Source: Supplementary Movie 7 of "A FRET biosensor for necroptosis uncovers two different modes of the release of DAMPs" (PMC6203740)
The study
The authors built SMART, a FRET biosensor made from a fragment of mouse MLKL placed between YPet and ECFP, meant to monitor MLKL activation by RIPK3 in living cells. They use it with imaging of tagged nuclear proteins to study how dying cells release danger-associated molecules (DAMPs).

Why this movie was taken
It follows the sensor and one nuclear DAMP, HMGB1, in the same cell. Mouse L929 fibrosarcoma cells stably expressing SMART were transfected with HMGB1-mCherry and treated with TNF plus the caspase inhibitor zVAD (TZ) to induce necroptosis. Left: SMART FRET/CFP ratio in pseudocolour (no colour scale is printed; blue low to red high is the usual convention). Middle: DIC (transmitted light) merged with HMGB1-mCherry (magenta). Right: HMGB1-mCherry alone (magenta). HMGB1-mCherry is nuclear in untreated cells. The printed clock runs from 40 to 120 min, apparently time after TZ; the frame interval is not stated for this movie. Scale bar 20 µm.

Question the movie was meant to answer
Where is HMGB1-mCherry over time after TZ, and how does its timing relate to the SMART ratio and the cell's appearance?

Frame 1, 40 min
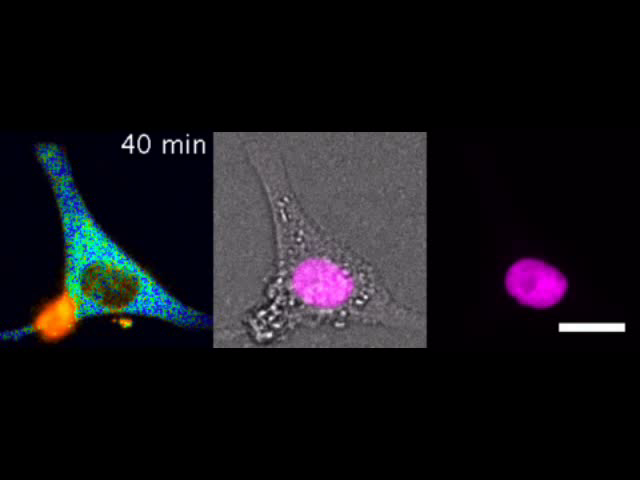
This L929 fibrosarcoma cell has been primed for necroptosis but has not visibly begun it. In L929 cells, TNF with caspases blocked by zVAD lets RIPK1 engage RIPK3, which phosphorylates MLKL; activated MLKL then oligomerises and permeabilises the plasma membrane. SMART carries an MLKL fragment between its two fluorophores. Its FRET/CFP ratio rises only when RIPK3 and MLKL are present, and tracks the movement of oligomerised MLKL to the plasma membrane more than phosphorylation of the sensor itself (PMC6551708). HMGB1 is a small chromatin protein that binds DNA loosely and exchanges quickly, so it can become a danger signal once the nuclear and plasma membranes stop containing it. The experiment asks how its escape is timed against MLKL activation.

At 40 min the cell is still spread and anchored by long tapering processes, with a smooth outline and granules or vesicles around the nucleus. SMART fills the cytoplasm at a mostly low ratio, so there is little sign of MLKL activation yet; the sensor is sparse in the nucleus, making the ratio there unreliable. HMGB1-mCherry is overwhelmingly nuclear, with a weaker patch that is probably a nucleolus. Only a trace, about 3% of the nuclear brightness, follows the cytoplasm; this may be a small cytoplasmic pool or background fluorescence. The compact, granular body pressed against the cell has a high ratio and no HMGB1-mCherry. It is probably an untransfected neighbour already dying, or its remains.

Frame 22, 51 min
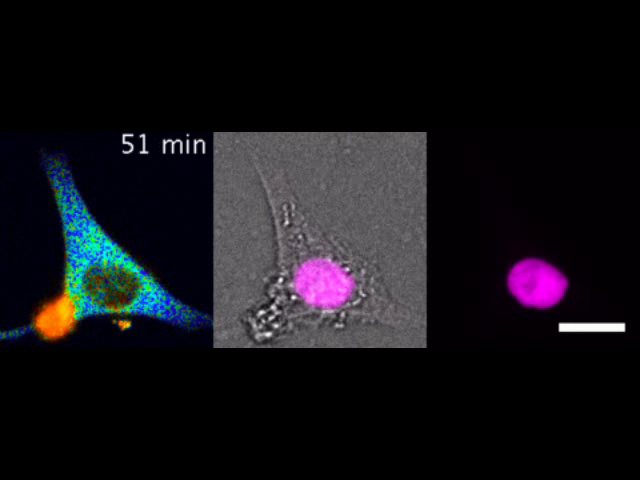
The cell remains in the lag before necroptosis. Over these 11 min the cytoplasmic SMART ratio stays low, with no rise beyond pixel noise, so too little MLKL has been activated to register. Upstream, RIPK1 and RIPK3 are probably still assembling into necrosomes, a step this sensor would not report. HMGB1-mCherry stays in the nucleus, with its weaker nucleolar patch intact, and the cytoplasmic trace seen at the start does not increase. TNF and zVAD exposure alone therefore has not displaced it from the nucleus.

The one gradual change is at the far end of the long process, where the SMART signal fades and the tip narrows. The cell may be thinning or slightly withdrawing that process, as motile fibroblast-like cells routinely do, though a small focus shift could contribute. Because the cell body neither rounds nor swells, this is weak evidence for early death. The adjacent compact body keeps its high ratio and shape, which fits a cell already dead or a remnant.

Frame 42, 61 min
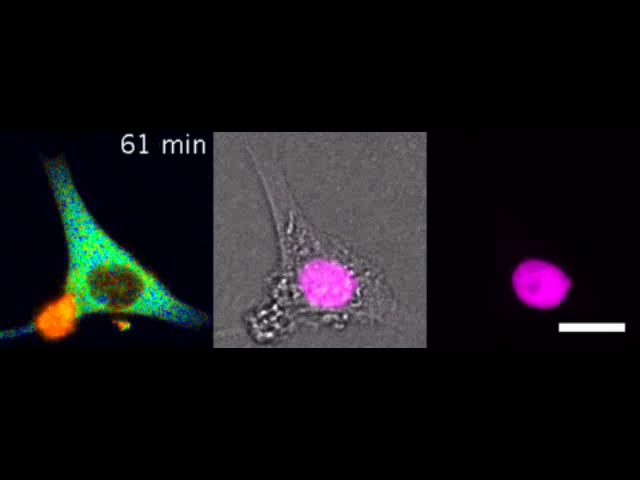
The cell has left the lag phase: RIPK3 has probably begun to activate MLKL, while the membranes still look intact. The SMART ratio holds at its starting level until about 55 min, rises from about 56 min and clearly exceeds pixel noise by 61 min. The rise spreads through the cytoplasm around the nucleus and into the base of the long process, while the tapering tips lag. A graded rise fits progressive recruitment of the sensor pool as necrosomes accumulate. The lagging tips could mean that signalling starts near the cell centre, but thin cytoplasm also gives a less reliable ratio. Photobleaching or drift could mimic a slow rise, though the compact body's ratio hardly changes.

HMGB1-mCherry stays nuclear, its faint cytoplasmic trace barely changes, and the cell remains spread without ballooning. The sensor therefore responds before any detectable HMGB1 escape. In human epithelial cells, phosphorylated MLKL builds up at the plasma membrane until it passes a lytic threshold (PMC7305196), which could explain why the sensor responds while this membrane still holds.

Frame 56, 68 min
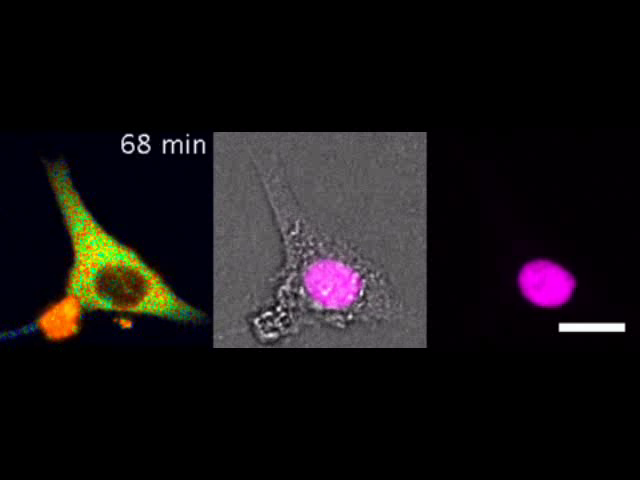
MLKL activation now affects most of the cell's sensor pool, while the plasma membrane shows no sign of failing. The cytoplasmic SMART ratio climbs fastest here, from intermediate at 61 min to fairly high at 68 min. The rise reaches well along the long process, leaving mainly the thin tip of the shorter process behind. That catch-up fits diffusible sensor and signalling complexes working throughout the cytoplasm, and weakens the earlier suggestion of a lasting centre-to-tip difference.

The nucleus contracts in outline, by roughly 9% in area over these 7 min, while its HMGB1-mCherry brightens and the total hardly changes. The protein is therefore being concentrated in a smaller or thicker nucleus rather than lost, although a focus change could contribute because the nucleus also shifts. The weaker, probably nucleolar patch becomes less distinct as the display nears its ceiling. No new cytoplasmic haze appears, so strong sensor activation alone has not released HMGB1.

The cell stays spread, but its flank beside the compact body bulges slightly. This could be early swelling or a small shape adjustment; there is no ballooning yet. Activated MLKL is probably still accumulating at the membrane.

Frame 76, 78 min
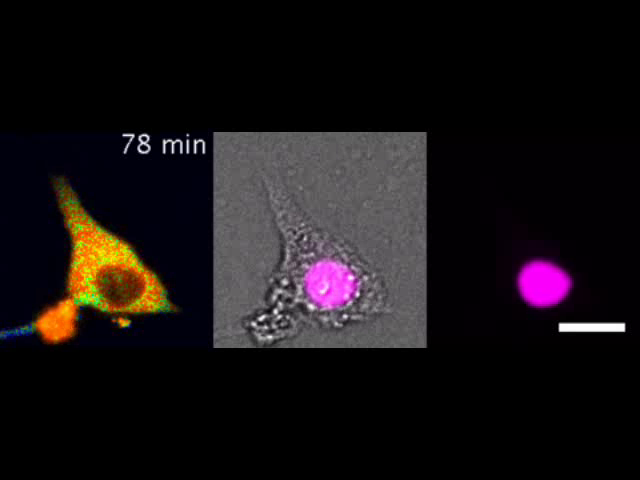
The cell brings its sensor response close to its maximum and starts to lose its spread shape. The SMART ratio climbs more slowly from 68 min and levels off by about 77 min, when the cell body nearly matches the compact neighbour; this fits that neighbour being a cell further along the same pathway. The process tips follow closely.

The shorter process pulls in, slowly at first and clearly from about 75 min, and the long one narrows. Rising contractility or weakening adhesion and cortical support could draw them in, perhaps as ion balance begins to fail, though ordinary retraction remains possible. There is still no ballooning, so gross membrane rupture has not occurred.

The nucleus reaches its smallest outline at about 74 min, about a quarter smaller than at the start, then begins to widen again as it becomes rounder. It probably thickens as the spreading forces on it relax. HMGB1-mCherry remains overwhelmingly nuclear with little change in total signal. The weaker patch is lost, but much of the nuclear signal is now at the display ceiling, so redistribution cannot be judged. The cytoplasmic trace is still only a few per cent of the nuclear signal and has grown little since the start, so it is no evidence that HMGB1 is leaving.

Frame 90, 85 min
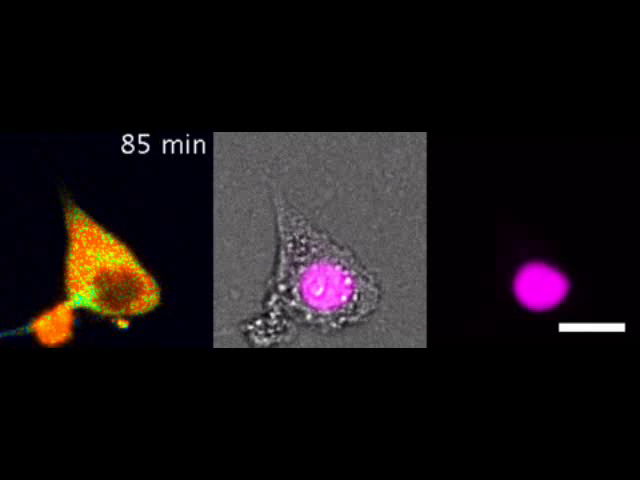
The cell is pulling in and rounding up, with its sensor response on a plateau and its membranes still holding their contents. The SMART ratio does not rise further after about 77 min, so most of the responsive sensor has probably already changed state, although the display range could also cap it. A patch beside the compact body stays lower throughout; local organelles or background signal could explain this as easily as weaker signalling.

The shorter process is fully absorbed by about 82–84 min, leaving a blunt, rounded flank, and the long process thins and shortens from its tip. Cortical contraction, loss of adhesion or failing cytoskeletal support could each drive this steady withdrawal. It is not rupture: the cytoplasm keeps its sensor and does not balloon. The nuclear edge blurs in the sensor view, probably because the rounding cell thickens around the nucleus.

HMGB1-mCherry stays sharply nuclear while the nucleus widens again by about 6% in area. The weak cytoplasmic trace rises only slightly, as expected where the cell thickens, so HMGB1 escape is not evident.

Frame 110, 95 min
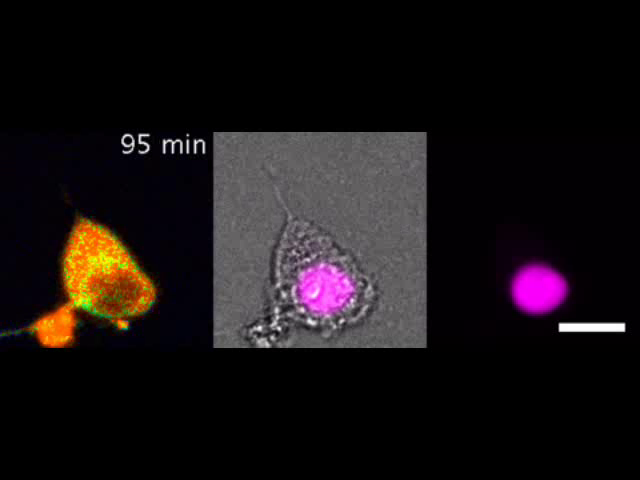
The cell is still drawing its cytoplasm inward while its membranes hold, so it remains between sensor activation and lysis. The long process empties toward the body between 85 and 95 min, leaving a thin thread, visible in DIC, that resembles a retraction fibre. Because the thread stays extended, the far tip is probably still anchored. Cortical tension or failing cytoskeletal support may therefore explain the withdrawal better than a general loss of adhesion.

The flank above the compact body changes from straight to convex. Early water entry through MLKL-damaged membrane could contribute, but the body shortens as it rounds and its outline area falls by about 3%, so cytoplasm redistribution is enough to explain it.

The SMART ratio stays at its plateau, with only pixel-scale fluctuation, and the cytoplasm retains its sensor. HMGB1-mCherry remains sharply nuclear, with no growing cytoplasmic haze, as the nucleus continues to widen slightly. Its retention has now outlasted the start of the sensor rise by about 40 min, so SMART activation clearly precedes detectable HMGB1 escape in this cell.

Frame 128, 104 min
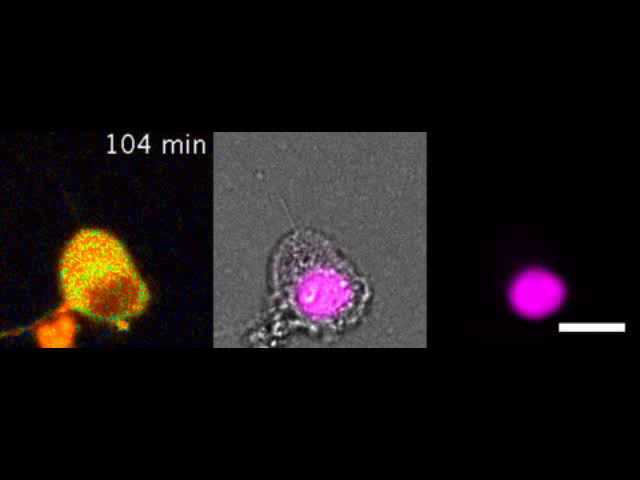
The cell is completing its rounding while its membranes still hold, so it remains between MLKL activation and lysis. Between 95 and 104 min the tapered base of the long process is absorbed steadily, turning the pointed end into a smooth dome while the thin fibre stays attached. Cortical tension, or pressure from early water entry, could shape such a dome. The body gets shorter and its outline area falls by about 3%, however, so swelling is not established.

The SMART ratio stays near its plateau, dipping at most slightly. The cytoplasm keeps its sensor, although background speckle has been strengthening since about 90 min, so sensor brightness needs watching for bleaching, defocus or a first leak. HMGB1-mCherry remains nuclear, with no growing cytoplasmic haze.

The compact neighbour changes outline and stays joined to the cell by a narrow neck. The slender process beside it has moved from a low ratio to a high one, though that dim signal is unreliable. The process stayed low while the compact body was high from the start, which is odd for one shared cytoplasm. It may belong to another cell whose own sensor is now responding.

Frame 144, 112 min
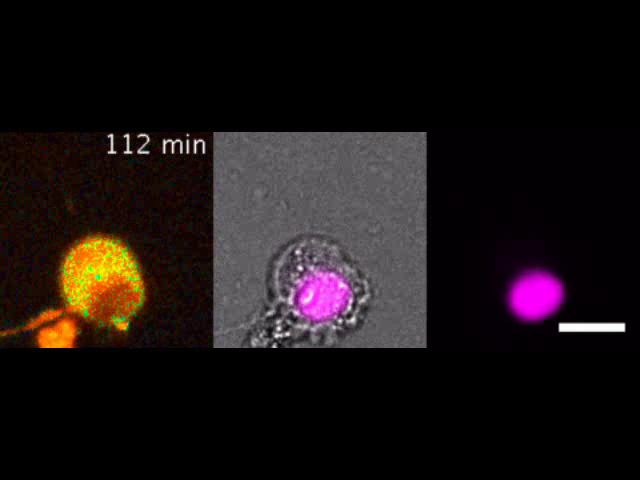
The cell has become nearly spherical without yet lysing. The shoulder beside the nucleus is absorbed by about 108 min. The anchoring fibre disappears near its base between 109 and 110 min, leaving a faint distal fragment, so it probably snapped or detached. With that tether gone, cortical tension, possibly helped by osmotic water entry, can round the free surface. DIC shows a smoother, clearer rim there by 112 min, which could be early swelling, but the cell has not enlarged in outline.

Cytoplasmic SMART stays near its plateau and shows no abrupt loss, so there is no sign of gross rupture. The faint high-ratio background outside the cell keeps strengthening gradually. Sensor from cells dying elsewhere could contribute, but background drift is as likely. HMGB1-mCherry remains sharply nuclear, about an hour after the sensor began to rise.

The slender process separates from the compact body while still reaching toward this cell, which supports its belonging to a different cell from that neighbour.

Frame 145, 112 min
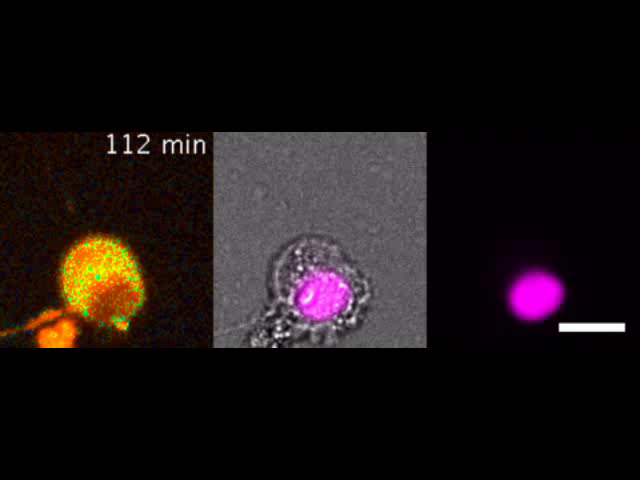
The cell did not visibly change. The printed clock still reads 112 min, so this is the same time point shown again, and it adds no evidence about how long the membranes hold.

The cell is still caught between MLKL activation and lysis. Its rounded cytoplasm keeps SMART at the plateau ratio, and HMGB1-mCherry stays compact in the nucleus, with no growing haze around it. The small high-ratio knob at the edge beside the nucleus is not a new bleb: it has lain in the same place since 40 min, then just clear of the cell, and the rounding cell has come to touch it. It is probably a cell fragment or old debris carrying sensor, so it says nothing about where this membrane is failing.

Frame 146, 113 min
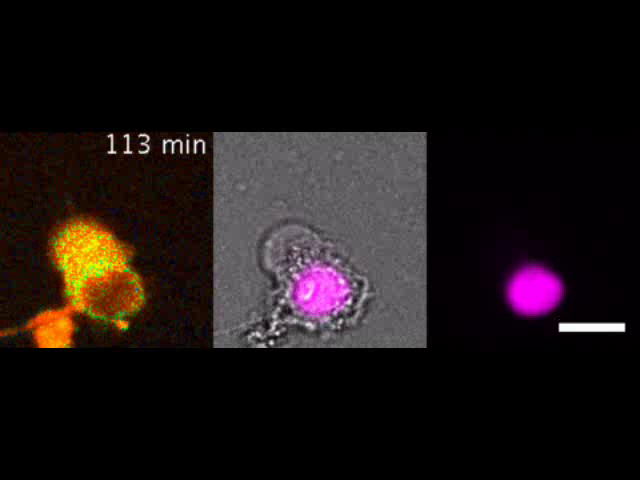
The cell has moved abruptly from slow rounding to ballooning, the first strong sign that its cortex is giving way. Within about a minute a broad, smooth bulge pushes about 5 µm out from the pole opposite the nucleus, with a waist where it joins the body and a smaller bump on one flank; the cell's outline area jumps by about 14%. In DIC the bulge looks clear while the granules stay crowded around the nucleus, so fluid cytosol has probably burst past a torn or detached cortex, leaving organelles behind. In necroptosis, ion and water entry through MLKL-damaged membrane can supply the pressure; actomyosin contraction could also drive it.

SMART fills the bulge at its plateau ratio, so the ballooned membrane still holds protein. The sensor signal over the nucleus drops sharply and only a thin sensor-containing rim now surrounds it, consistent with overlying cytosol draining toward the bulge.

HMGB1-mCherry stays nuclear; the bulge carries only the weak trace the cytoplasm already had. Ballooning therefore also precedes detectable HMGB1 escape here.

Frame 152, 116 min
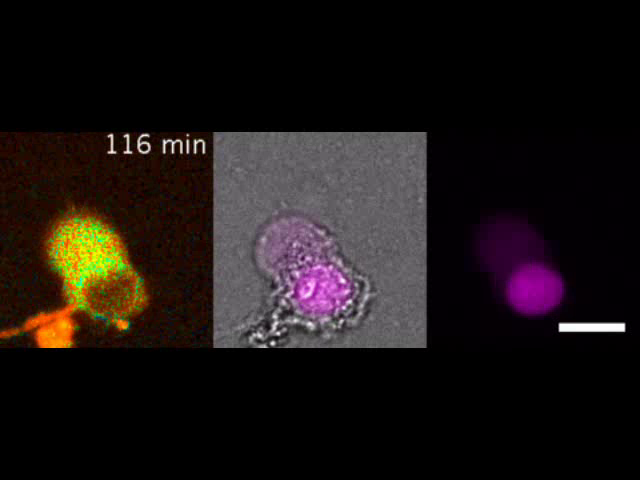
The cell now loses nuclear containment of HMGB1, while the ballooned plasma membrane still holds much of its protein. Between 115 and 116 min nuclear HMGB1-mCherry dims sharply and a weaker signal fills the bulge, about 3 min after ballooning and an hour after the SMART rise. The nucleus roughly keeps its size and outline, so it has not burst open. The authors' group reads such exit before rupture as MLKL-dependent permeabilisation of the nuclear membrane (PMC6551708). Ion entry loosening HMGB1 from chromatin could also contribute; this movie cannot separate them. About half of the displayed nuclear loss reappears in the cytoplasm, and no clear halo forms outside. The rest may lie out of focus or already be escaping, since protein in the medium would dilute below detection. This is exit from the nucleus, not yet proven release from the cell.

Before that, the bulge widens slowly, smoothing its waist and absorbing the flank bump, which fits continued water entry. SMART's ratio also slips from its plateau by about 115 min, although the bulge keeps its sensor brightness. Altered pH or ions affecting YPet, or incipient sensor loss, is likelier than reversed MLKL activation.

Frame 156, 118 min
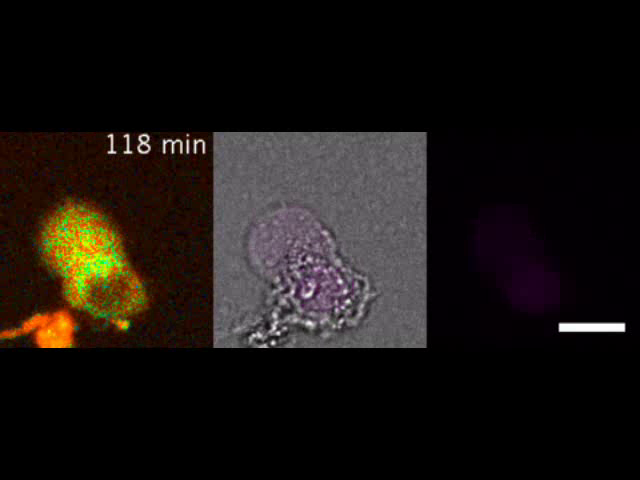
The cell is now releasing HMGB1 outright, so its plasma membrane can no longer be holding protein. Between 116 and 118 min nuclear HMGB1-mCherry falls by more than half each minute, to a faint trace. The bulge does not gain what the nucleus loses; it dims too, so the protein is leaving the cell rather than only redistributing. No clear halo appears outside, as expected if it dilutes quickly in the medium. Bleaching or defocus is unlikely to cause such an abrupt loss after long stability.

The bulge widens slightly without collapsing, and the nucleus remains recognisable at about its earlier size, which fits leakage through permeabilised membranes better than bursting. SMART dims slightly while the neighbour stays bright, and its ratio stays below the plateau, so sensor is probably escaping as well; loss of sensor through the ruptured membrane has been proposed for the ratio decline seen in necroptotic macrophages (PMC9722793). More of it persists than HMGB1-mCherry, perhaps because the larger sensor leaks slowly or is partly bound. The nucleus stays poor in sensor, so there is no sign of sensor flowing into it as HMGB1 flows out.

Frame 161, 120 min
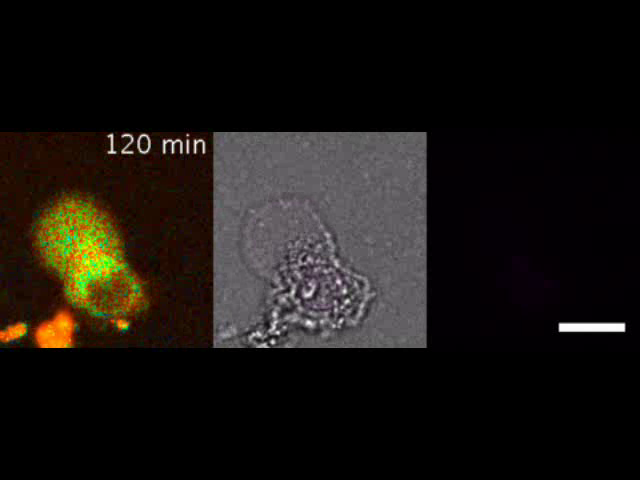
The cell has now lost nearly all its detectable HMGB1-mCherry. The signal keeps falling by about half or more each minute in both the nucleus and the bulge, with the nucleus remaining about twice as bright. The bulge therefore only seems to empty first, because it starts dimmer and vanishes by about 119 min while a weak nuclear trace survives to 120 min. Parallel loss fits the nucleus draining through a cytoplasm already open to the medium, with some HMGB1 perhaps held briefly by chromatin.

The bulge keeps expanding gently rather than collapsing, and its DIC edge grows fainter, probably because lost protein brings its contents closer to the medium optically. SMART dims modestly and its ratio stays below the plateau, yet much sensor remains. A selectively permeable membrane, or sensor bound inside, would explain this better than a wide tear, although different display gains prevent a direct comparison. The nucleus stays sensor-poor. Beside the compact body the slender process pulls away, leaving that body in place, as expected if it belongs to another cell.

In this cell, the SMART rise (from about 56 min) precedes ballooning (113 min), HMGB1 nuclear exit (about 116 min) and its loss from the cell (116–120 min).

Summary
TNF with zVAD is known to let RIPK1 engage RIPK3 in L929 cells. RIPK3 activates MLKL, which permeabilises the plasma membrane. SMART's rise needs both proteins and tracks movement of oligomerised MLKL to the plasma membrane (PMC6551708). In this cell the SMART ratio stayed low until about 55 min, rose throughout the cytoplasm and reached a plateau by about 77 min. Meanwhile the nucleus contracted in outline by about a quarter, with little change in its total HMGB1-mCherry, then partly re-expanded. The cell withdrew its processes, clearly from about 75 min, and was nearly spherical by 112 min, still holding sensor and nuclear HMGB1-mCherry. At 113 min a smooth bulge ballooned from the pole opposite the nucleus, probably as water entry or contraction overcame a weakened cortex. Between 115 and 116 min HMGB1-mCherry left the nucleus and entered the bulge. From 116 to 120 min it faded from both compartments, by about half or more each minute, indicating escape through a permeabilised plasma membrane. The bulge kept expanding, and the SMART ratio slipped below its plateau from about 115 min while substantial sensor remained. The sequence fits MLKL-driven lysis. This movie has no control of its own, but in the companion movie with the RIPK3 inhibitor GSK'872 the sensor stays low and cells stay spread to 150 min.

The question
HMGB1-mCherry is overwhelmingly nuclear at 40, 68, 104 and 113 min, with only a constant weak cytoplasmic trace. It spreads into the ballooned cytoplasm at about 116 min and is almost undetectable by 120 min. Its exit follows the start of the SMART rise by about an hour, the ratio plateau by nearly 40 min, and ballooning by about 3 min. SMART activation alone therefore does not coincide with release; exit is tied closely to late membrane failure. The movie answers the order clearly for this one cell. It answers release only partly, because extracellular HMGB1 is never seen and small early leaks would be missed. It cannot show how much the delay varies between cells.

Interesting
First, the cell retracts and rounds for over 30 min before ballooning. Sublytic MLKL activity or altered cortical tension might drive this. Another L929 cell in the study shows the same order, with ballooning by 124 min and a membrane-impermeant dye entering by 126 min. The sequence is certain, its cause is not. Myosin inhibition, imaging of actin and calcium, and MLKL-deficient cells would test it.

Second, HMGB1-mCherry enters the bulge before it disappears, while the nucleus keeps its approximate outline. Nuclear exit may thus be separable from cell release. The authors' group attributes it to MLKL-dependent nuclear membrane permeabilisation (PMC6551708); chromatin unbinding is another possibility. A companion movie separates the steps more widely: HMGB1-mCherry spreads through the cell by about 118 min, but captured release appears only by 144 min. I am fairly confident of the order and unsure of the mechanism. Co-imaging a nuclear-targeted inert protein, an envelope marker and a membrane-impermeant dye would help.

Third, much SMART remains after HMGB1-mCherry is lost, and its ratio falls. The larger sensor may leak slowly or be bound, while ions, pH or sensor loss lower its ratio. Dephosphorylation of the sensor is an unlikely cause, because mutating its phosphorylation sites does not affect its response (PMC6551708). Confidence is moderate for retention and low for cause. Inert proteins of different sizes and a control sensor that cannot respond to RIPK3 or MLKL would separate these.

